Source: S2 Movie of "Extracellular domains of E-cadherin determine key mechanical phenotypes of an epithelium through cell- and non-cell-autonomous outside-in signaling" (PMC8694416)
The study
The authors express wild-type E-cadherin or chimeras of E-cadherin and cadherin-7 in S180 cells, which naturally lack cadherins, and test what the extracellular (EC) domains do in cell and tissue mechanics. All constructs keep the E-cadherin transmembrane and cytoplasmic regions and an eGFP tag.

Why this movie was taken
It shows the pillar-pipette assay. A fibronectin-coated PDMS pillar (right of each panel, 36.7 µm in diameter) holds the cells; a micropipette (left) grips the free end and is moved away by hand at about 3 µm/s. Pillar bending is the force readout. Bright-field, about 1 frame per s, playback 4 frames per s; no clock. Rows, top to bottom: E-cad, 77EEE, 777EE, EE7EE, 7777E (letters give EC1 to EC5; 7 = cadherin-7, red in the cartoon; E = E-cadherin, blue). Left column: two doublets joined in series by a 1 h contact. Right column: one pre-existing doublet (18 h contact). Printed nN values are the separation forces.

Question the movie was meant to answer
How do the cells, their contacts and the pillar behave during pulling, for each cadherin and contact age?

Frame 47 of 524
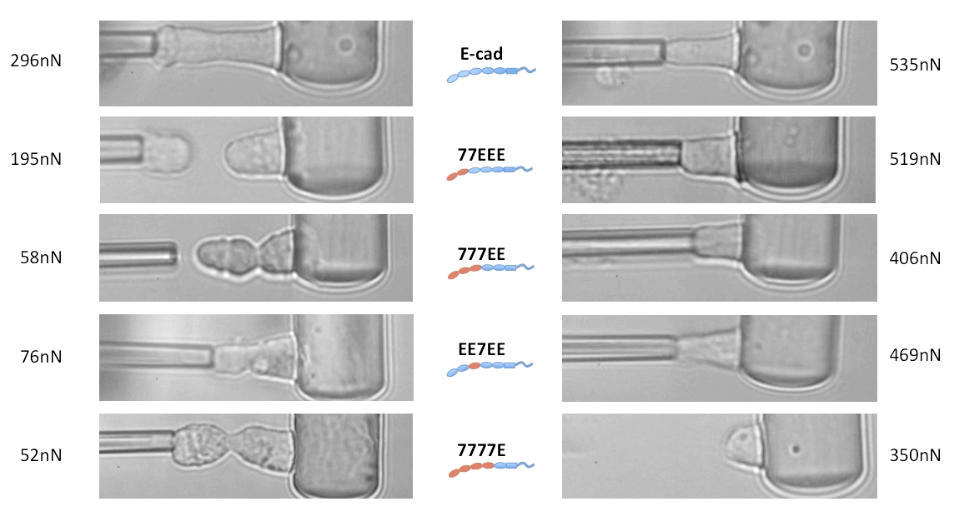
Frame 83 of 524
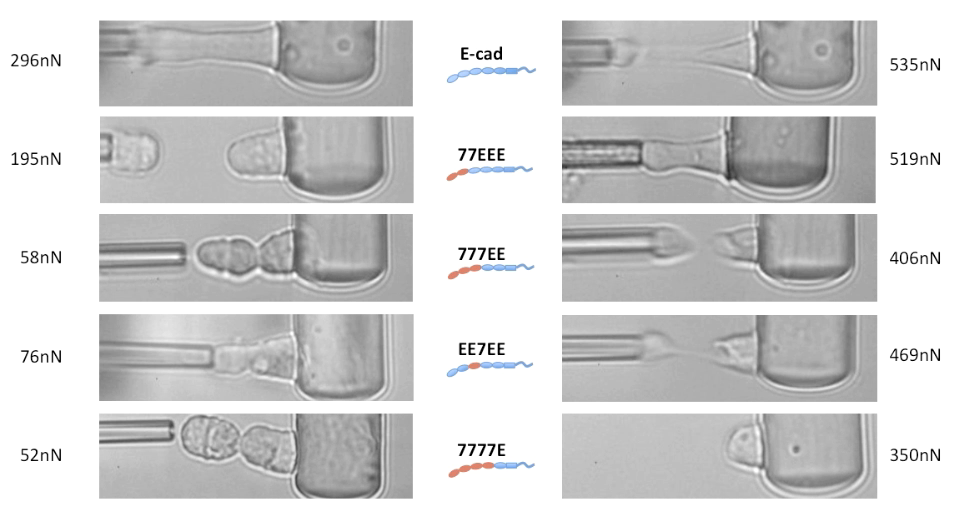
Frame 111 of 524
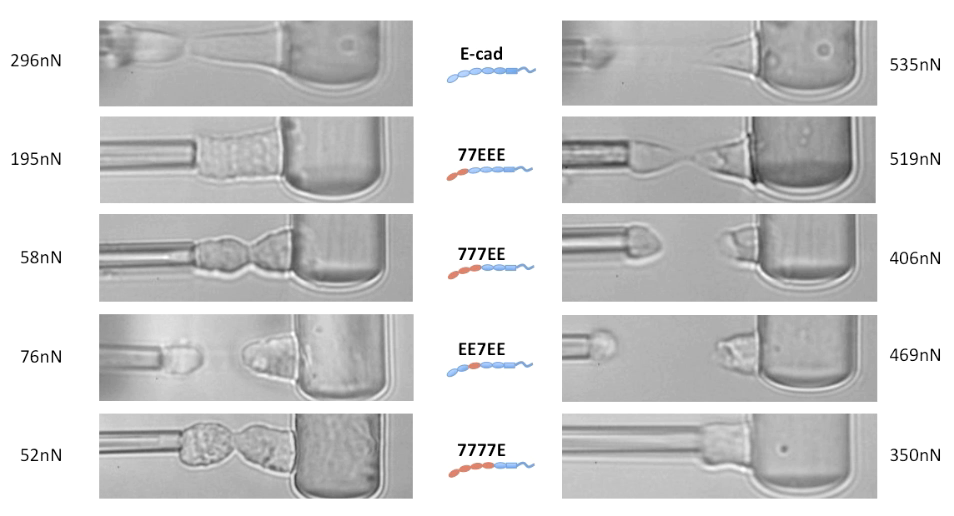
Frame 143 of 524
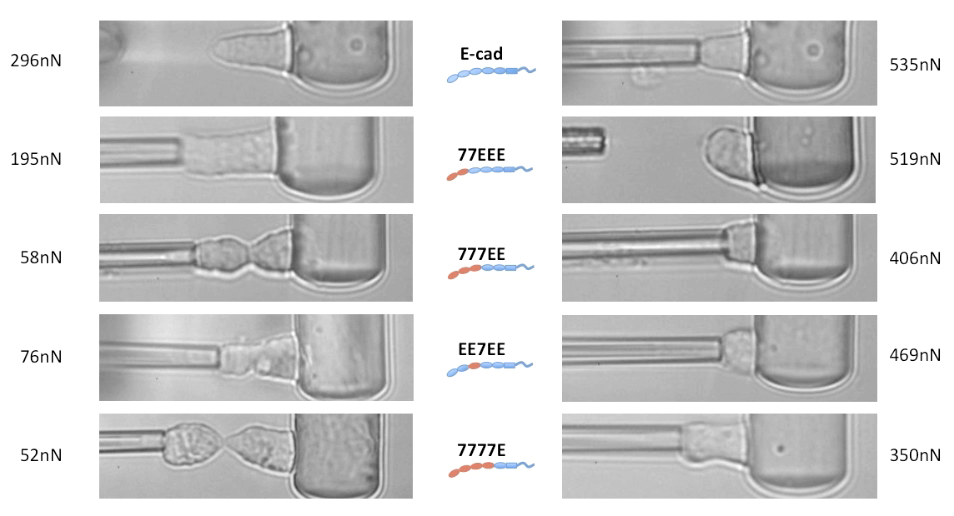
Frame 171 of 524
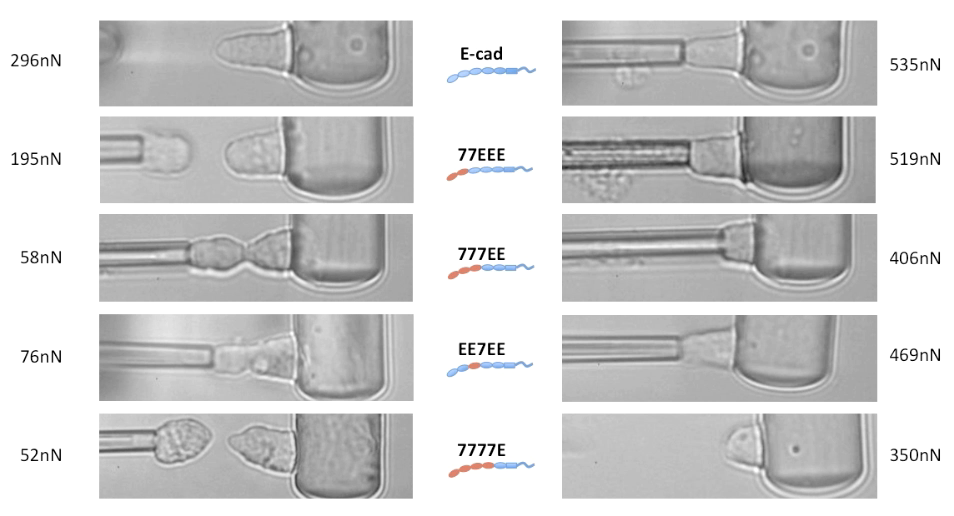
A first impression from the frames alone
The anchored cone has an inner outline set back from its tip, so the break may not follow the original cell-cell boundary. Seen: before collapse, the 18 h 77EEE column shows an internal line about two thirds of the way from pipette to pillar (frames 60-90). After collapse (frames 105-135) the pinch is at the cone tip, but a jagged dark line lies roughly halfway back inside the pillar-side cone. The 18 h 777EE stump has a sharp inner arc with a fainter cap beyond it, and the EE7EE stump has a toothed inner edge. Two readings are open. (a) If the line is still the cell-cell boundary, the tip came from the gripped cell, so the cell body or membrane tore while the adhesion survived. (b) If the boundary is at the pinch, the gripped segment kept about the same length, the anchored segment roughly doubled, and the inner line is a nucleus, fold or torn cortex. Under (a), the printed force would be a lower bound on adhesion for mature contacts. The notes assume a break at the contact and do not explain this line. Reading (a) is speculative.

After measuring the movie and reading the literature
Inner line in pulled-apart cells, origin unresolved
In 4 of 5 tightly stuck cell pairs pulled apart on film, one half shows a sharp inner line set back from its tip (3 on the pillar side, 1 on the pipette side), but bright-field images cannot tell whether that line is the old border between the two cells or just a fold or other structure inside one of them.

What would decide this question, a two-colour pull or the cadherin fluorescence during the break, is not in the movie, and my volume tests came out mixed. The origin of the line stays open.

What is seen: after separation of the five mature doublets, one per cadherin, 4 of 5 show an inner outline set back from the tip. It is in the anchored half for 77EEE, 777EE and EE7EE and in the gripped half for 7777E. In only 1 of 5, 77EEE, is a line also visible before the break. There it moves outward with the stretch, sharpens from 13.6 to 34.6 times background variation, and stays 23 px from the pillar end through the break. Each panel is a few held stills, repeated, and the break is not recorded.

For an ordinary reading, in 77EEE the column had clearly narrowed ahead of the line one still before collapse, and the volume behind that neck changed by about 6% or less on breaking (1293, 1364, 1236 um3). The cone can therefore be the same material drawn thin. Before the break the line covers only about 28-37% of the width. In 777EE and EE7EE it is not seen before the break and may be a product of separation. A fold, retracted cortex, concave contact face or nuclear edge would fit; none was tested.

Against it, the volume behind the line is steadier (896-966 um3) than that behind the neck (1236-1579 over the same stills), and matches one average cell computed from Table 1. If the two cells are equal, the pinch is the better border in 77EEE, but the inner line is better in 777EE (48% against 68% anchored) and in EE7EE (68% against 79%), with 7777E a tie. Cell hidden in the pipette could reverse these, and I did not measure it for those three. The 1 h stumps do not give a clean control: strong internal texture appears in 777EE and 7777E.

So the first reader's observation stands, while its reading that the break missed the contact is neither shown nor excluded. I put a structure inside one cell at about 45% for 77EEE, a tear through the partner at 25%, and leftover partner membrane or cortex at 20%.

The source paper does not describe the line in the text and figures read and does not exclude rupture at the cytoskeleton or within the cortex. A review already reports tethers with intact trans-bonds and a cytoplasmic weakest link. What is left as new is the unexplained outline itself. No other movie opened contains this assay.

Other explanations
(a) The line is the original contact and the tip is torn from the other cell: about 25%. For: steadier enclosed volume; near one average cell; nearly proportional movement with stretch; in 777EE the arc splits the exposed volume 48:52; traced 77EEE gripped piece is 727 um3 afterwards against about 1150 before, though that trace stops at x = 600 and misses its pipette end. Against: partial width before the break, no line before the break in 777EE or EE7EE, and the gripped 77EEE piece looks smooth and closed at frames 125-135; resealing not excluded. Exposed volume before and after agrees within 9% in 777EE, EE7EE and 7777E (1769/1925, 2162/2124, 2791/2728), so no gross leak, which does not exclude a resealed tear.
(a') The contact fails but partner membrane, cortex or tether stays behind: about 20%. For: cap in 1 pull (777EE), tether in 1 (EE7EE); published tethers. Against: ownership of the membrane is unlabelled.
(c) Focus or optical effect: about 10%. For: focus shifts at the break and lighting is uneven. Against: line persists across stills and moves with the cell.
Splice or compression: rejected as the cause of the line, but held stills mean no extra replicates.

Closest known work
Nearest, opened (passages): PMC3722483, review 'Three Functions of Cadherins in Cell Adhesion'. It says separating cells often stay joined by membrane tethers with cadherin at their base, suggesting detachment inside the cell with trans-bonds intact, the weakest link being cytoplasmic. Same: mechanical separation, possible failure away from the trans bond. Left as new here: only the bright-field inner outline, in 4 of 5 single pulls, with unknown origin. PMC8694416, source, opened: names cytoskeletal and cortical rupture as possible, no line. PMC6481720, not opened, seen in search results only: mechanical stimulation of suspended doublets, protein recruitment. PMC2172605: tried, not in the open collection; identity not checked. Searches were few and this is not an exhaustive negative.

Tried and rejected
Loop repeats as replicates: same stills. Ridge strength as a contact-line detector: not specific; 1 h stumps score 6% (E-cad), 40% (77EEE), 83% (777EE), 39% (EE7EE) and 95% of rows (7777E), and the 7777E 1 h stump also shows dark irregular internal lines by eye. So a 1 h versus 18 h contrast is not established; only by eye do E-cad, 77EEE and 777EE (3 of 5) lack an inner arc at 1 h. I withdraw the first draft's argument that intact mature contacts in 1 h stumps are normally invisible. Equal volume split: 1 of 4 for the pinch, 2 of 4 for the line, 1 tie, not decisive. Proportional movement: any material line would do this. Not run: whole-doublet (dome) volumes for 777EE, EE7EE and 7777E, which would correct for cell drawn into the pipette; only 77EEE has one (3216 um3). Hand-read outlines carry about +-10% or more and assume axial symmetry.

